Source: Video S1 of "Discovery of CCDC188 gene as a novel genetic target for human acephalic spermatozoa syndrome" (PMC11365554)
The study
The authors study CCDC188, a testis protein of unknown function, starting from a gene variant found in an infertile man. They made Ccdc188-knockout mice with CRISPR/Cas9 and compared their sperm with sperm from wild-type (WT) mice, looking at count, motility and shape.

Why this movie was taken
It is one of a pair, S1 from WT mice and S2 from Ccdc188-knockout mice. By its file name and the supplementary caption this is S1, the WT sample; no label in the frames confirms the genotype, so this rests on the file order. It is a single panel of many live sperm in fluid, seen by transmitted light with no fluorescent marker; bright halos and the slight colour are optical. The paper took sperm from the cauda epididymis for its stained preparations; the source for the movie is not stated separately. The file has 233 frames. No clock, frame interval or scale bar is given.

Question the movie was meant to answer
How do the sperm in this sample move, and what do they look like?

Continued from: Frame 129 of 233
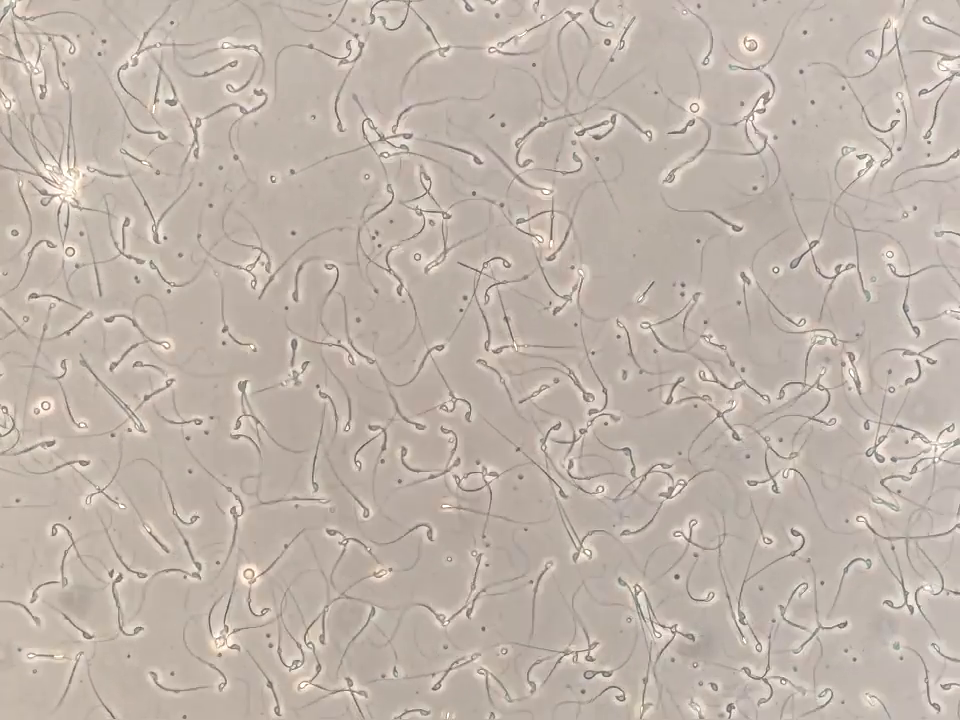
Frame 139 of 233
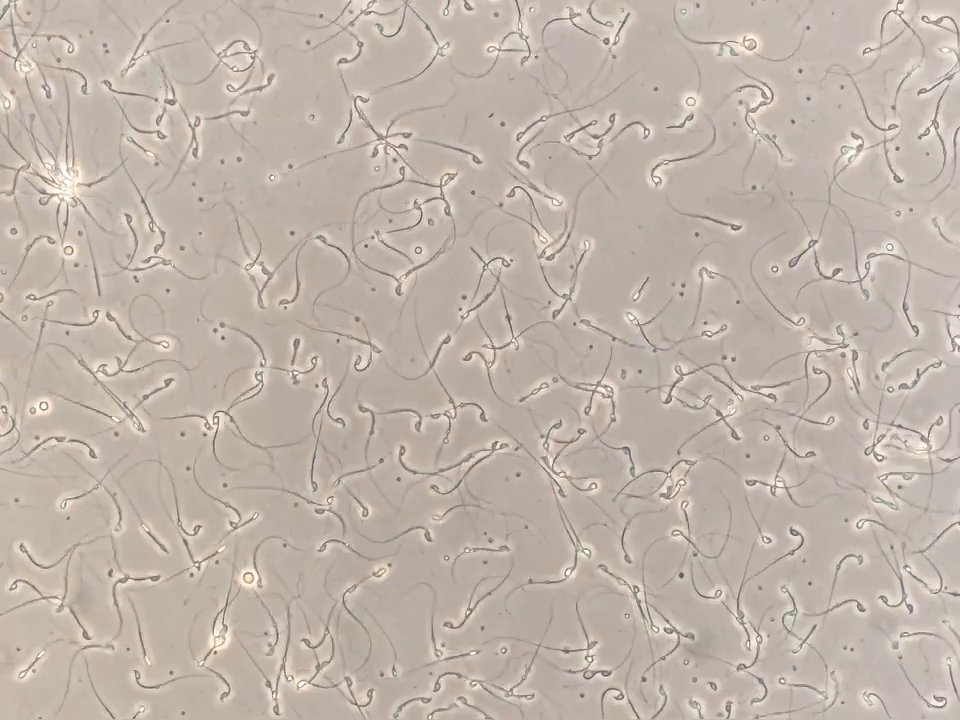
Two neighbours bordering the open space now show similar motors with a moving head and with a fixed one. The upper swimmer, probably two sperm lying side by side with their heads together, swings down and then sideways, as the midpiece goes from a gentle arch to nearly straight and then bends close behind the head, while the thin tail re-curves too. It gains only about a third of a midpiece length, so much of that effort turns it. The sperm below keeps its head in place while its midpiece alternates between a shallow S-shape and a cup about every five frames, with the tail following. Its dyneins are evidently working and its head is probably stuck to the glass; because the same S-shape returns every cycle, widely spaced views could make it look inactive.

Near the short-stub cell, what appears to be one swimmer advances head first by about half a midpiece length, ending with a straighter midpiece, which again suggests thrust from farther back. The stub cell itself creeps slightly, in the direction in which floating particles drift, so it is probably carried passively rather than beating.

The head-to-head cluster persists while its tails fan out differently, and beating elsewhere continues without clear decline.

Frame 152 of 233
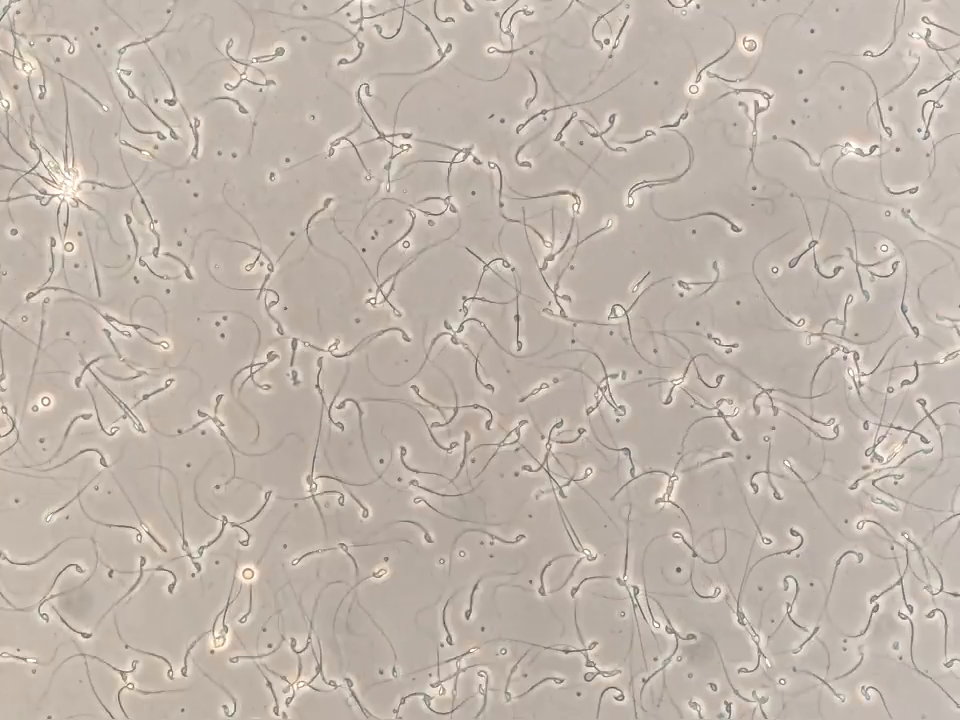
Two sperm joined at the head can make progress together, and their crossing midpieces again produce an outline that looks like one deeply curled tail. Left of centre, two midpieces cross just behind a pair of touching heads and enclose a loop, which opens, narrows and re-forms, while the heads advance by over half a midpiece length. Both axonemes are probably beating out of step, turning the pair while still giving thrust.

The upper swimmer bordering the open space also gains over half a midpiece length as its midpiece swings between two orientations and returns to the first after about seven frames. By the end its two midpieces and tails lie visibly side by side and bend alike, so it is two sperm beating nearly in step. The sperm below keeps its head fixed and beats on, its cup shape returning about every five or six frames, with one slower swing near the end. Held heads and joined heads therefore have different effects: the first stops progress, the second need not.

The straight pair and head-to-head cluster persist, and motility elsewhere shows no clear decline.

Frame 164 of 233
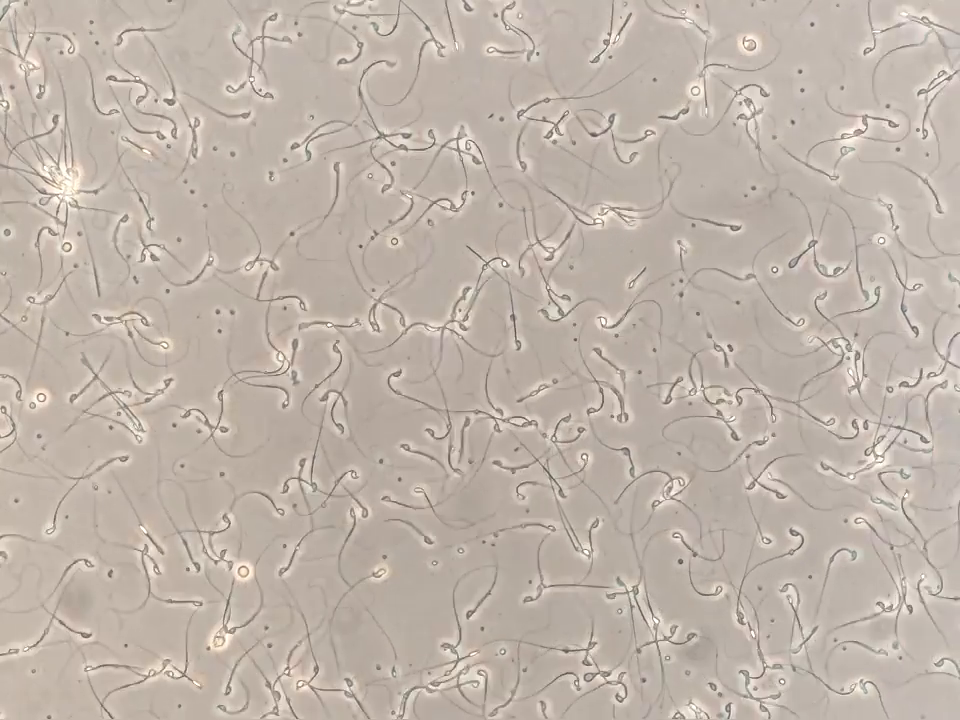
Head-to-head contact between working sperm now lasts beyond a moment, so sticking is a more plausible source of the crowd's restrained cells. At the left edge of the open space, a joined pair arriving from the left reaches a single sperm about midway through the interval, and a second joined pair closes in from the right. All the heads then stay close for about six frames while their flagella take new curves. Their motors still run, but adhesion is not proven, since opposed swimmers could simply hold each other up.

Below them, two other sperm with their heads together hold their midpieces in a loop for about six frames, then open it and run nearly parallel, with their heads moving on by about half a midpiece length. The strong bend was thus part of active movement and not a fixed defect. In the centre, another sperm advances more slowly but steadily, its midpiece bending only gently, again consistent with thrust from the thinner tail.

A nearby straight sperm stays motionless as active tails cross it, so passing flow is not moving settled cells. The large head-to-head cluster persists, its tails rearranged, and beating shows no clear decline.

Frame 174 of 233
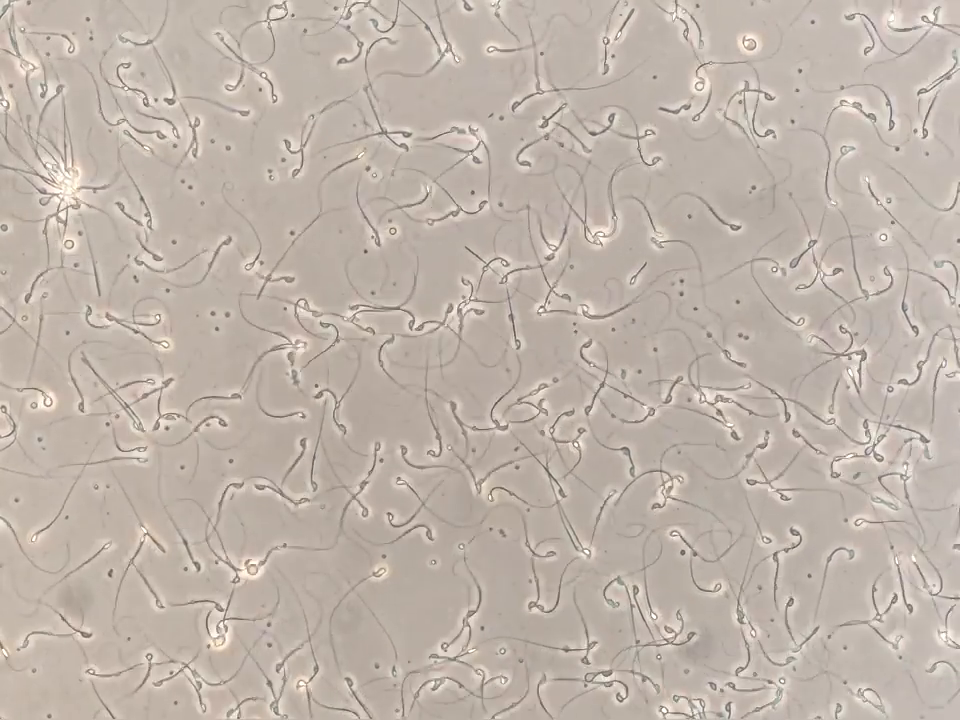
A sperm inside the open space now gives the cleanest case of a working motor on a fixed head. Its midpiece goes from nearly straight to S-curved, straightens, arches and returns to the S-curve about six frames later, while its head hardly moves. That repeat points to active dynein-driven bending rather than passing flow, with the head probably stuck to the glass. A curved cell below it keeps its shape and place, as a probably inactive neighbour would.

Above and to its right, a freer sperm swings its head from side to side yet advances head first by about a third of a midpiece length or slightly more, so similar bending yields progress when the head can move. At the left edge of the open space, heads remain close while their flagella swing from sideways to upright. This fits lasting contact, but the group shifts slightly and individual cells are hard to follow. The straight pair and head-to-head cluster persist, and beating shows no clear decline.

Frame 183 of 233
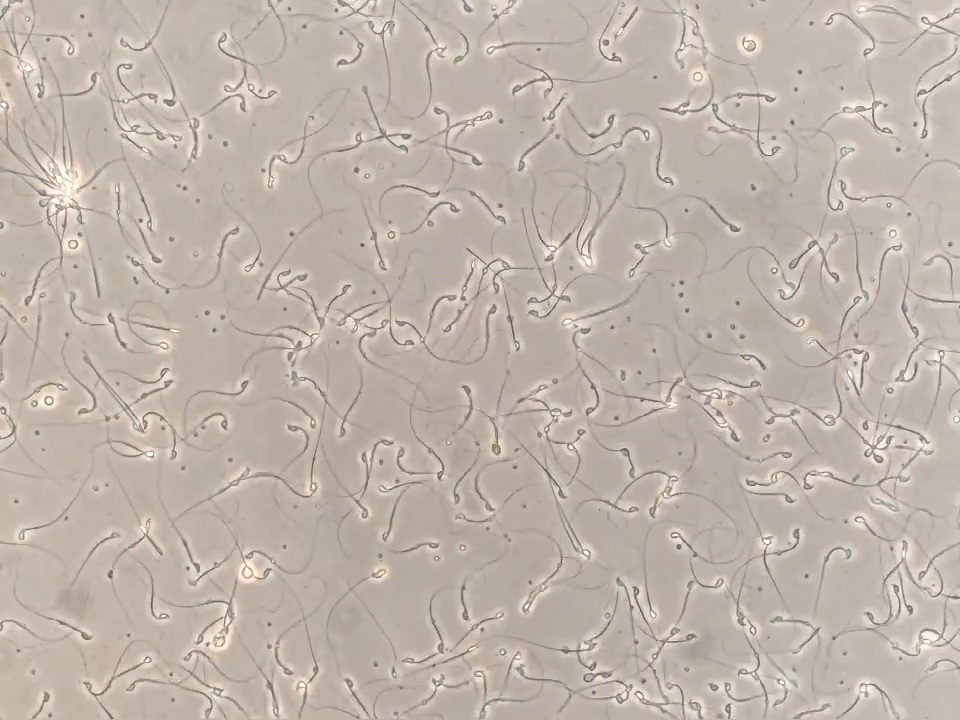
Sperm joined at the head can still beat with their flagella running together. At the left edge of the open space, one close group keeps its heads within a small area while what look like two side-by-side flagella go from almost level to arched, then upright, then partly back. The two trace similar curves, so probably two cells are beating nearly in step. In other sperm, nearby flagella can synchronise through the fluid they share; here touching heads could also contribute. Just above, a second joined pair parts its midpieces into a loop, closes them again side by side, and advances by over half a midpiece length, so being joined does not by itself stop progress.

The fixed-head sperm inside the space goes from S-curved to straight to arched, returning to its starting shape after about nine frames rather than six, so its beat has become slower or less even. Above it, the freer sperm gains about half a midpiece length while its head swings, and the fixed-shape curved cell below stays unchanged. The straight pair and large cluster persist, with no clear decline in beating.

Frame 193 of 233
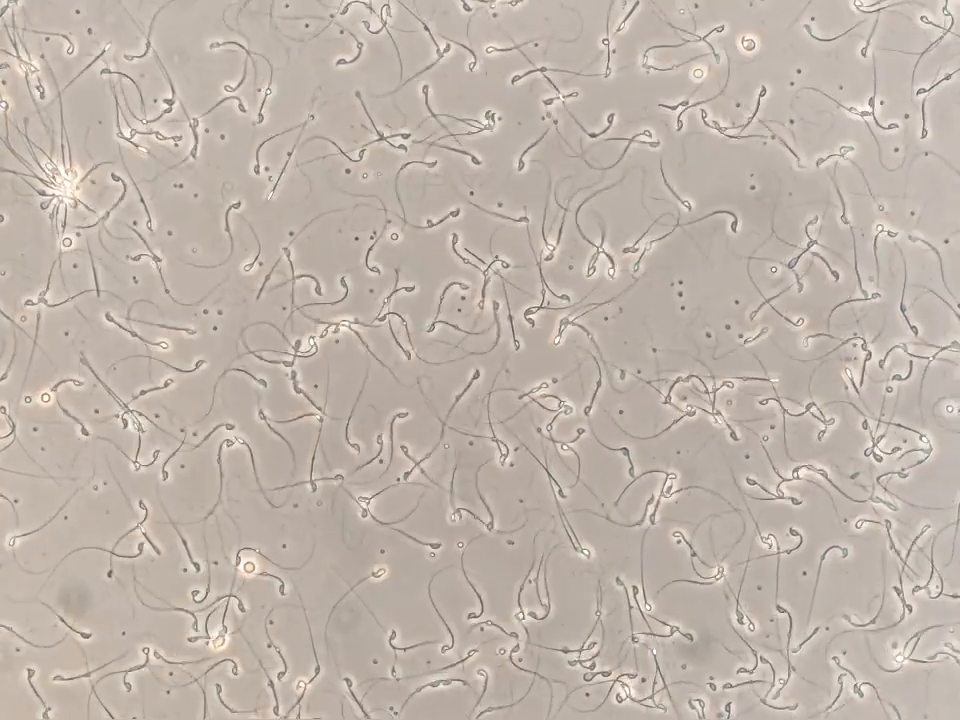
Joint beating between neighbouring sperm now looks temporary rather than locked. At the left edge of the open space, the upper pair starts with parallel midpieces, opens into a narrow loop and runs alongside again. It ends with the midpieces crossed and two heads visible side by side, about half a midpiece length farther on. Their motors have probably slipped out of step while the heads stayed close, so any adhesion is loose enough for them to pivot; a focus change may make the heads look more separate. The group below stays closer to parallel, its flagella going from sideways to upright and largely back over about eight frames, which still fits coupling through contact or shared fluid.

The fixed-head sperm cups once, then bends sharply just behind its head and is still holding that hook as the interval ends. Its tail stays nearly still meanwhile, so dynein activity has probably stopped switching sides for the moment. Above it, the freer sperm gains about half a midpiece length, while the curved cell below stays unchanged. The straight pair and large cluster persist, and beating elsewhere shows no clear decline.

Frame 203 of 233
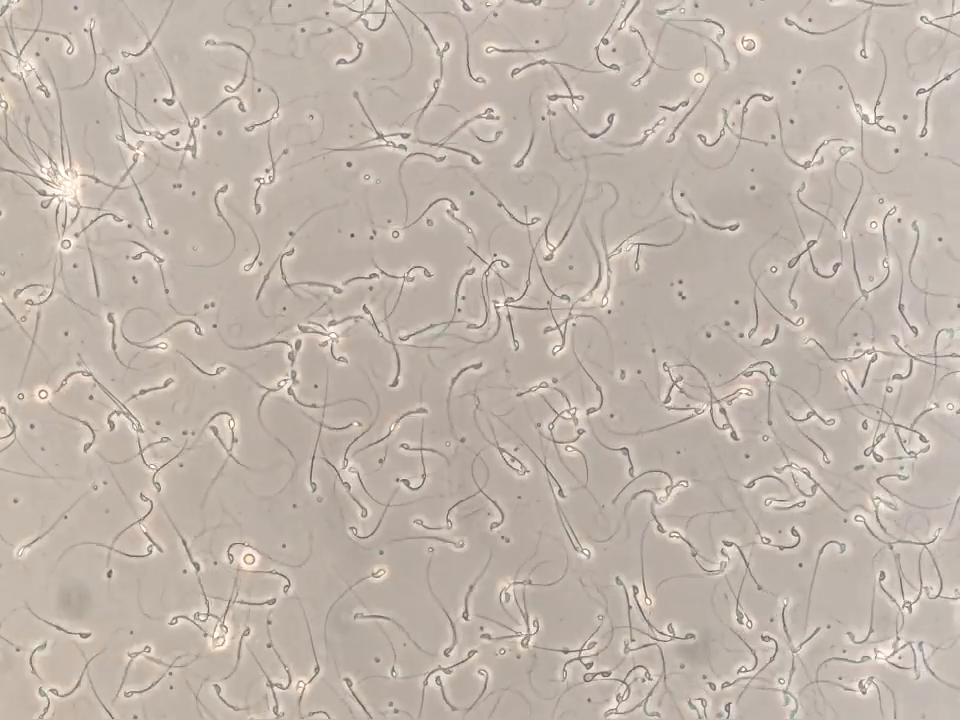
Two head-joined sperm show again that shared attachment does not lock their beating, or hold them in place. Right of centre, the pair's midpieces start crossed, open into a broad loop, narrow until they lie side by side, then bend together to one side. Meanwhile the heads advance by over half a midpiece length. Both motors are probably working, but in changing phase, so the cells bend apart and together while still moving as a pair. At the end the heads look separate again, so the bond is loose, or the cells partly overlap.

The fixed-head sperm in the open space keeps its sharp hook until about frame 199, then swings out of it and cups again, so its motor had paused and not failed. In the centre of the crowd, another sperm keeps its head in a small area while its midpiece swings from one side to the other and back within ten frames, as expected if dynein activity switches sides on a held head. Below it, a freer sperm alternates between arched and nearly straight and gains about a third of a midpiece length head first.

The straight pair and large head-to-head cluster persist, and beating shows no clear decline.

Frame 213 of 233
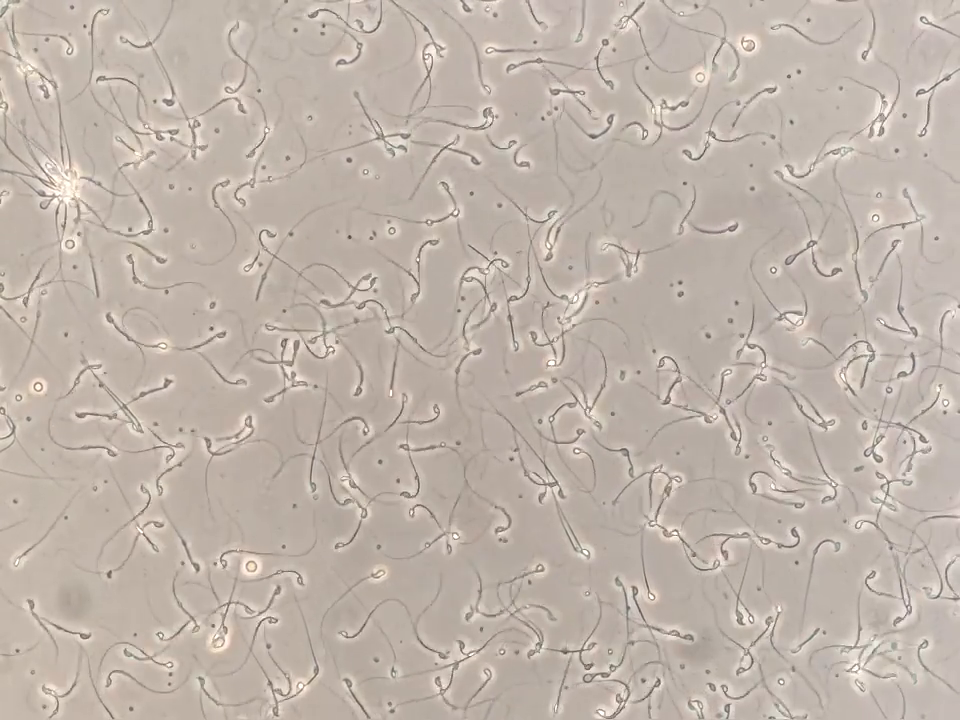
The sperm in this sample share the same fluid and temperature but still differ sharply in activity, so inactivity probably lies in individual cells or their attachment to the glass, not in the medium. Just above the motionless straight pair, two head-joined sperm are plainly alive: their midpieces enclose a narrow loop, bend together into an arch, part widely and then cross, while their heads advance by over half a midpiece length. Both axonemes therefore appear to be working, while the straight pair beside them keeps its shape and place. To their right, a cup-shaped cell and a hooked one also hold fixed curves while midpieces beside them change bend. The inactive cells may have lost ATP or membrane integrity, or may be stuck along their length; unstained cells cannot distinguish these.

Below and to the left of the straight pair, what appears to be one freer sperm gains about half a midpiece length, its midpiece opening from a bend and tilting sideways, so bending there both turns and advances it. The large head-to-head cluster persists, and beating shows no clear decline.

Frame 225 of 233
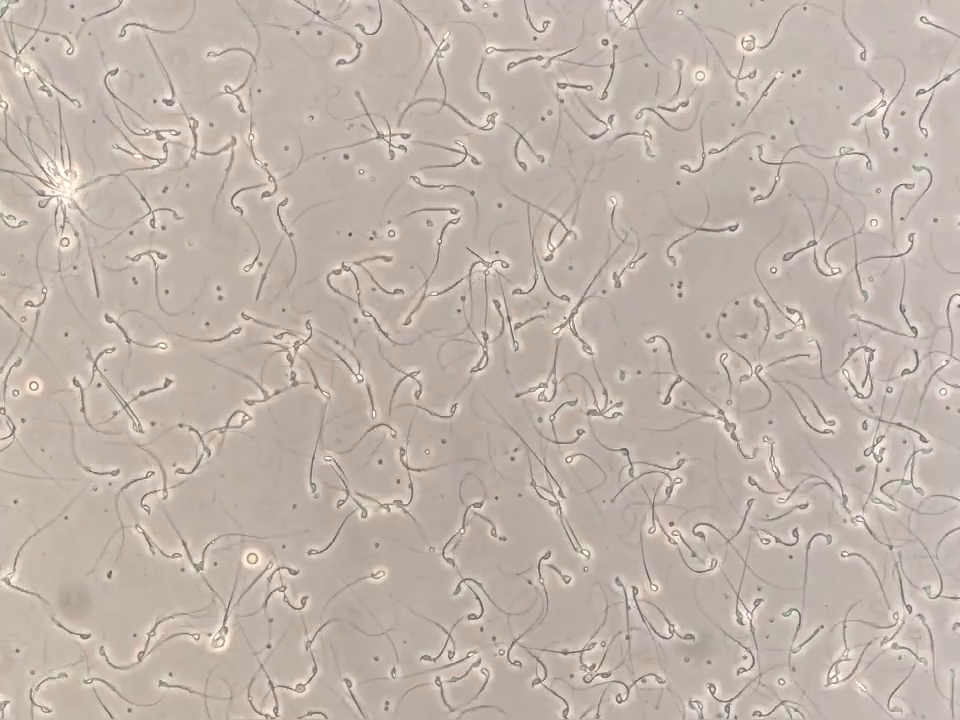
The sperm near the centre of the crowd are still turning the same kind of bending into different outcomes near the movie's end. Below a small anchored group, what appears to be one sperm swings its midpiece from upright to nearly level and back to a slope, while its head gains about half a midpiece length. To its right, another bows to one side, leans the other way and bows again, but its head ends close to its start. Both flagella are probably bending through alternating dynein activity; the second is likely restrained at the head rather than short of power.

The anchored group's midpieces swing from slanted to nearly upright and back over about eight frames around the same site. In the open space, the fixed-head sperm also changes from a shallow cup to an arch, so this restraint lasts many swings without stopping the motor. The straight pair and the large head-to-head cluster persist, and beating elsewhere shows no clear decline.

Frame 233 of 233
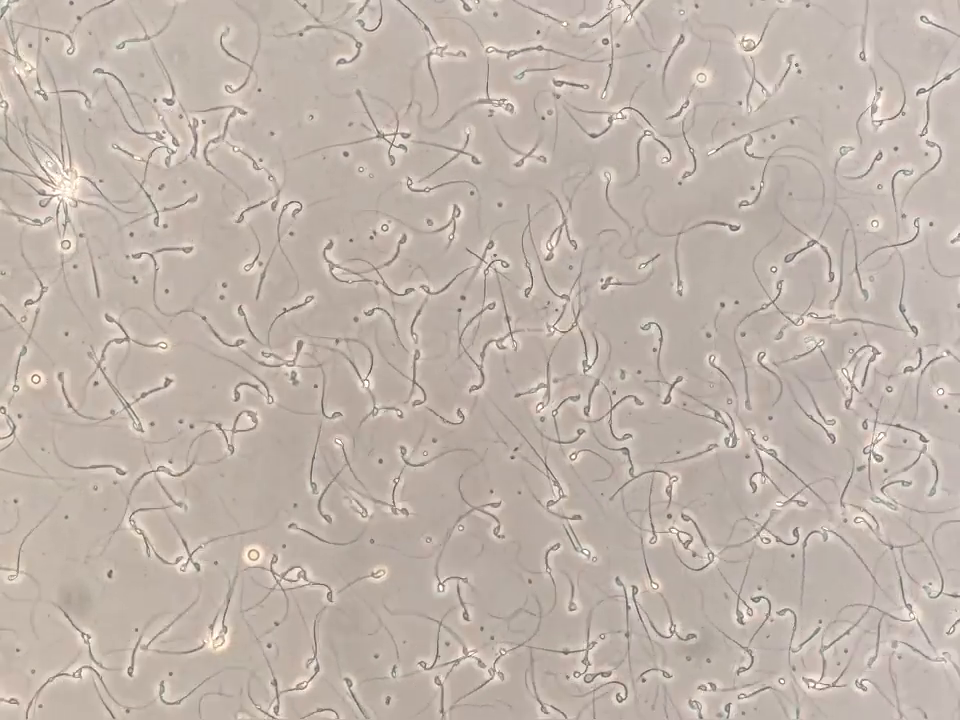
The sperm end the movie as they began, with working flagella, and progress is limited more by heads sticking to the glass than by the motor. Just below a small anchored group near the centre, one sperm's midpiece goes from an arch to a cup and then nearly straightens, while its head leads it forward by about a third of a midpiece length. Its dyneins have probably switched sides, turning part of the bending into thrust. To the right of the centre, two head-joined sperm part their midpieces into a loop, close them and part them again, gaining about half a midpiece length, so joined heads can still travel. The fixed-head sperm in the open space tips its midpiece, passes through a cup and returns to an arch within eight frames, with its head hardly moving. The straight pair and large head-to-head cluster persist.

Over the whole movie, many cells beat vigorously with heads attached and tails intact, as expected of functional, presumably wild-type sperm, alongside a stuck or inactive minority. This is the baseline for the knockout; the crowding and missing frame interval prevent firm values for motile fraction or speed.

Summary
Each sperm carries a condensed nucleus in its head and drives it with a flagellum anchored at the neck. From other work, axonemal dyneins slide microtubule doublets, and the resulting bends push fluid backward. Here the flagella were beating by frame 14 and showed no clear decline through frame 233; real times are unknown. The clearest single cell, a sperm with its head fixed beside the open space, returned to the same cup shape about every six frames for the whole movie, but paused three times in a sharp bend behind the head for eight to ten frames (about 43–50, 83–91 and 190–199) before beating again. Free cells advanced by up to a midpiece length in 12–15 frames (54–69, 92–104). Several swimmers were two sperm joined at the head, whose midpieces closed, parted and crossed while the pair still advanced by about half to three-quarters of a midpiece length per interval (82–117, 139–152, 174–203, 203–213). Looped outlines (104–117, 139–152) were such pairs, not coiled tails. A minority, including the straight side-by-side pair, kept their shape and place throughout, and the head-to-head cluster persisted. Floating particles crept steadily in one direction while settled ones did not, a weak drift too small to explain the sperm's bending or varied headings.

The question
The movie answers this in large part. Many sperm beat vigorously, some progress head first singly or in pairs, others swing around a held head, and some are inactive; roughly a quarter of the visible flagellar length stays put over any 40 frames. Frames 54–69 show progress best, and frames 129–174 beating on a fixed head. Most traceable cells have a small, often hooked head joined to a thicker midpiece and long, thin tail, visible from frame 1; many midpieces carry a bead. Heads stay with their tails during strong bending, with no widespread decapitation or fixed coiling. The companion movie S2 instead shows mostly flagella tipped by small round swellings with few hooked heads, which supports reading S1 as wild type; in an independent Ccdc188 knockout, essentially all cauda sperm were headless, against about 10% in controls [PMC11736427]. Crowding, faint tails and the missing time and length scales prevent reliable values for motile fraction, speed or abnormal forms.

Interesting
Sperm pair by their heads and travel together. That pairs move is certain; that their heads adhere, perhaps by the hooks, is likely. A head-joined trio of mouse sperm has been seen to progress faster [PMC4354980], but in the mouse female tract linked sperm were rare and no faster than single ones [PMC11584178]. Tracking singles and pairs at known frame rate, with acrosome stain and gentle dispersal, would test whether pairing helps or is an effect of crowding.

The fixed-head sperm stops and restarts its beat, each time in the same kind of hook. A brief failure of dyneins to switch sides, perhaps from a calcium change or contact with the glass, could explain it; the pauses are certain, their cause unknown. Calcium imaging of held sperm at high speed would separate these.

Many midpieces carry a bead, probably a retained cytoplasmic droplet and thus a sign of epididymal maturation stage. I am fairly confident of this, but a local membrane swelling is possible. Droplet staining, electron microscopy and comparison of caput with cauda sperm would test it, alongside whether beads predict motility.

Joined sperm beat nearly in parallel (frames 150–152, 174–183), then part and cross (183–203). Coupling through fluid or head contact may be weak and slip. High-speed phase tracking of touching and separated pairs, at varied viscosity, would test this.

